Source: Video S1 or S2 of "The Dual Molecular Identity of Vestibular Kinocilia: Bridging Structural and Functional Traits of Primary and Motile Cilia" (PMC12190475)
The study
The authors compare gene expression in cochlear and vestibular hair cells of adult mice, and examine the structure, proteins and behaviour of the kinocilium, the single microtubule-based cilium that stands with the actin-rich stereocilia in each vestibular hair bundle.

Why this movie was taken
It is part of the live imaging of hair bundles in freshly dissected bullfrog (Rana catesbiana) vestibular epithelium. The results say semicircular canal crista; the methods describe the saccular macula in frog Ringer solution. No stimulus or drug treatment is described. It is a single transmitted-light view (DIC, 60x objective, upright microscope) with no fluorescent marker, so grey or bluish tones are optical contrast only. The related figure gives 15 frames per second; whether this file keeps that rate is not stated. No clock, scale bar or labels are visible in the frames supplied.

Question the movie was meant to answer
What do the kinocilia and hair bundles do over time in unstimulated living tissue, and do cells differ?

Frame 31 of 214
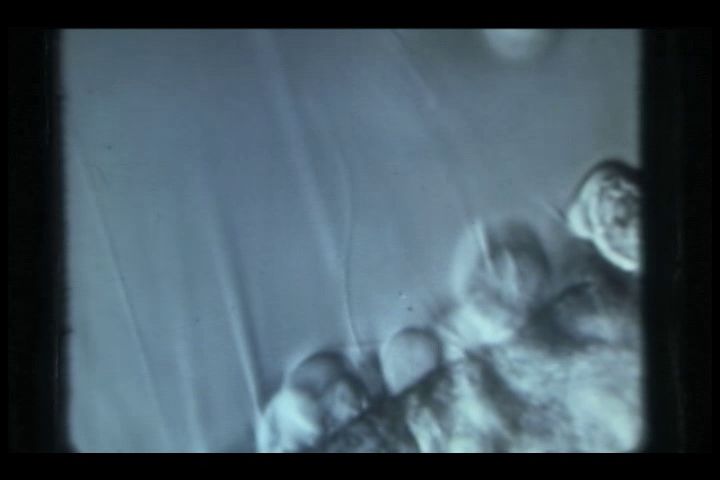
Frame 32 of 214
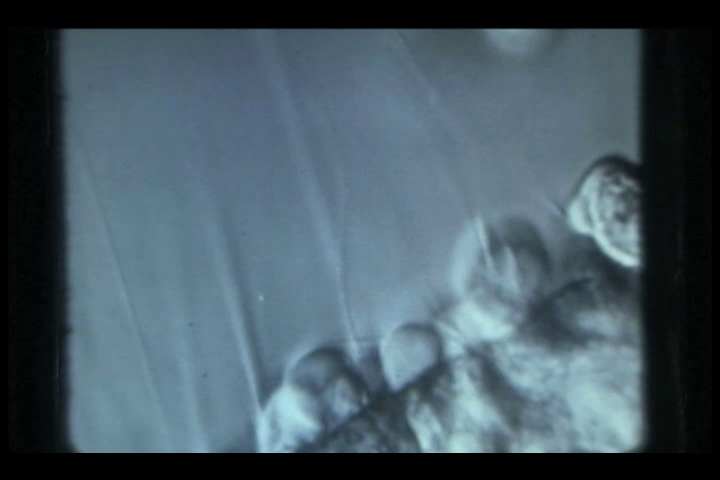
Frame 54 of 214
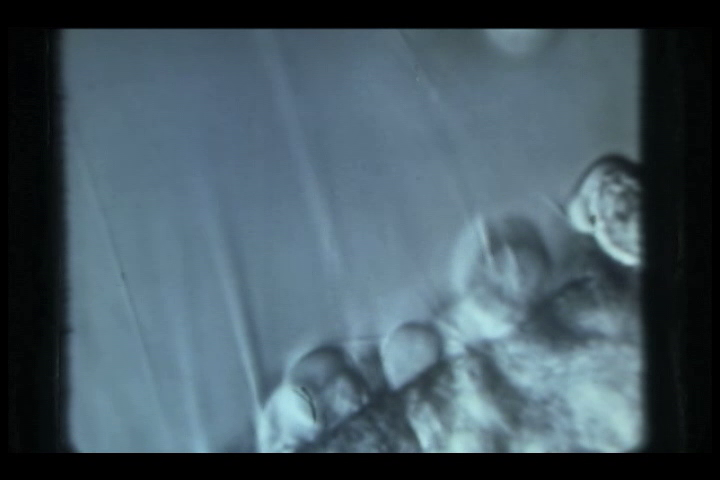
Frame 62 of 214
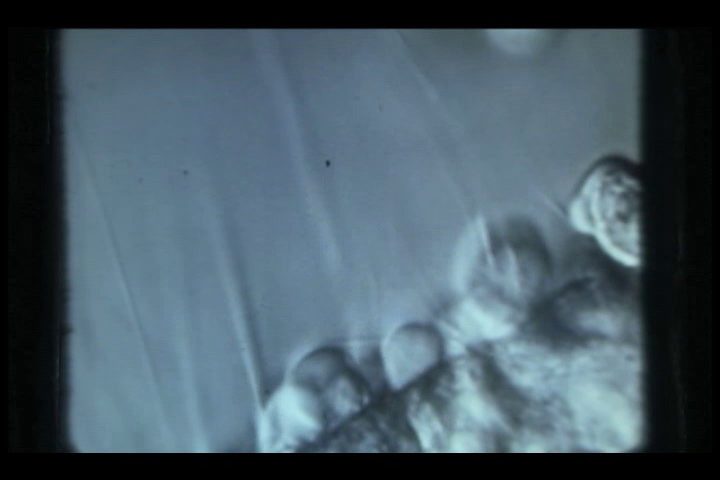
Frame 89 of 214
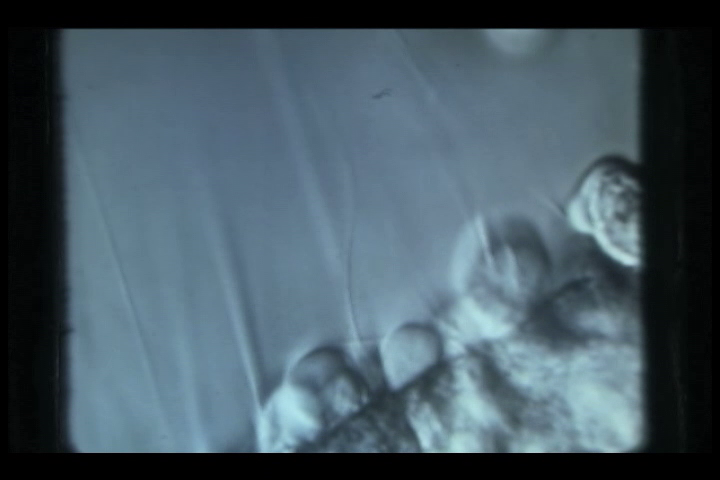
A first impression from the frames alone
Slow outward bow, then a fast return that appears to overshoot upright. Seen: the outward phase takes most of the cycle, while the sweep from full bow to a faint line on the dome side can take about two frames (145-147). The line recurs at the same phase (25, 128, 147, 165, 189-190) and goes as the S-curve re-forms. Known: in a viscosity-dominated fluid a passive elastic shaft should not overshoot its rest shape. Inference: the return is probably actively powered, with unequal drive in the two directions.

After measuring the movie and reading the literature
Frog kinocilium bends slowly, then whips back fast
In two films, probably of the same cell, a hair-like kinocilium from a frog balance organ leans over slowly and whips back about four to seven times faster as a bend climbs from its base, which looks like an ordinary ciliary beat rather than a spring overshooting its rest position.

What cannot be tested comes first. Overshoot needs a rest shape and a powered return needs a block of dynein or ATP. Neither exists in these films, so the mechanism stays an inference.

A kinocilium is the one true cilium in a vestibular hair bundle and is usually thought not to beat. This film shows one that does. The first reader noticed that it bows slowly, returns fast, and briefly appears as a faint line on the dome side.

That observation holds for one shaft. The file is a film transfer with one duplicate in five frames, and dust stays in single film frames, so blending does not create the line. The beat lasts 16.3 +/- 1.8 film frames over 10 beats. The line appears within three film frames of full bow in 10 of 10 beats, and 0 of 1,000 random alignments match its averaged contrast. The slow stroke moves at a median 3.8 px per film frame in 10 of 10 beats. The return could be followed directly in only 2 of 10 beats, at 17 and 25 px per frame; averages and the timing bound agree with a four- to seven-fold difference.

The better description is a bend that starts at the base. Row 300 turns back before row 240 in 10 of 10 beats, and row 315 leads by about three film frames in 8 of 8 trackable beats. In the second film, probably the same cell, a far-side bulge is seen in 24 of 26 beats against 2 of 26 controls, and shifts toward the tip in 25 of 26 against 11 and 15 of 26 controls. Against this, an earlier dust-sensitive score found only 3 of 26, and the first step of the climb is distal in only 15 of 26.

The dome-side position is then simply one end of the stroke. The base moves too, so 'upright' is undefined. An active axoneme is the likely cause, but a passive shaft with a driven base could also lag, recoil may help the return, and the view is a projection.

The paper already reports flagella-like beating and shows five stills. Fast and slow strokes are standard for motile cilia. What is left is a measurement of one cell's stroke. Older frog and eel work was not available. The stated 15 frames/s and 10 Hz do not both fit this film.

Deciding test: high-speed, multi-plane tracing of more cells, then the rest shape of the same shaft after ATP depletion, with bundle polarity recorded.

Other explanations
1. Active bow then passive elastic snap-back, with the true rest position on the far side (about 10%). For: unequal speeds. Against: the base turns back while the upper shaft still bows in 10 of 10 beats, and a bulge climbs in 25 of 26. Not excluded.
2. Base-driven motion of a passive shaft (about 5%). For: base leads. Against: neighbouring shafts and domes look still, though I did not measure them separately. A passive dragged shaft can also lag, so base lead alone does not decide.
3. Separate static structure or dust (below 1%): 10 of 10 beats, 0 of 1,000 alignments.
4. Out-of-plane sweep as the whole cause of the apparent fast jump (about 3%; likely contributes). For: faint, defocused return. Against: lower shaft seen on both sides of the jump.
5. Strobing or time reversal by film rate (about 2%). Against: sharp slow phase, faint fast phase, base-to-tip order. Filming rate unknown, so not formally excluded.

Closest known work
Nearest: PMC12190475 and PMC13108966 (passages opened), the same films: beating already reported; left as new are only the stroke-speed ratio, phase-locking and base lead in this one shaft.
PMC6197291 (passages opened): single mouse tracheal cilia, fast effective and slow recovery stroke. Same asymmetry, different cilium.
PMC12517402 (passages opened): Tetrahymena fast and slow strokes in 3D; says 2D projections are often unsatisfactory.
PMC4924999 (passages opened): model of asymmetric beats with opposing dyneins for principal and reverse bends; not kinocilia.
PMC13143272 (opened in full): commentary, whip-like frog kinocilia, no stroke analysis.
PMC3555896 (opened): most zebrafish otic-vesicle cilia, including kinocilia, immotile.
Flock 1977 and Rusch & Thurm 1990: reported kinociliary beating as cited by the paper; not found, not read, may already describe the stroke. eLife text says the latter saw beating only in deteriorating tissue.

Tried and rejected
Single-frame tracking of the return: only 2 of 10 beats passed, so phase averages and a timing bound were used. Media-4 score taking the strongest row band: 3 of 26, because dust raised the control threshold to 14.4; replaced by the sixth-strongest band, with the same score on slow-phase controls. This change was made after seeing the first result, which should be kept in mind; the dust explanation rests on isolated high control values. First right-line score confused by dust (value 13). One script returned nothing. Blending rejected. Media-4 averages carry a fixed negative ghost from median subtraction. Beat ends were set by hand-checked frame lists. Media-4 frames 225-275 left out (focus change).

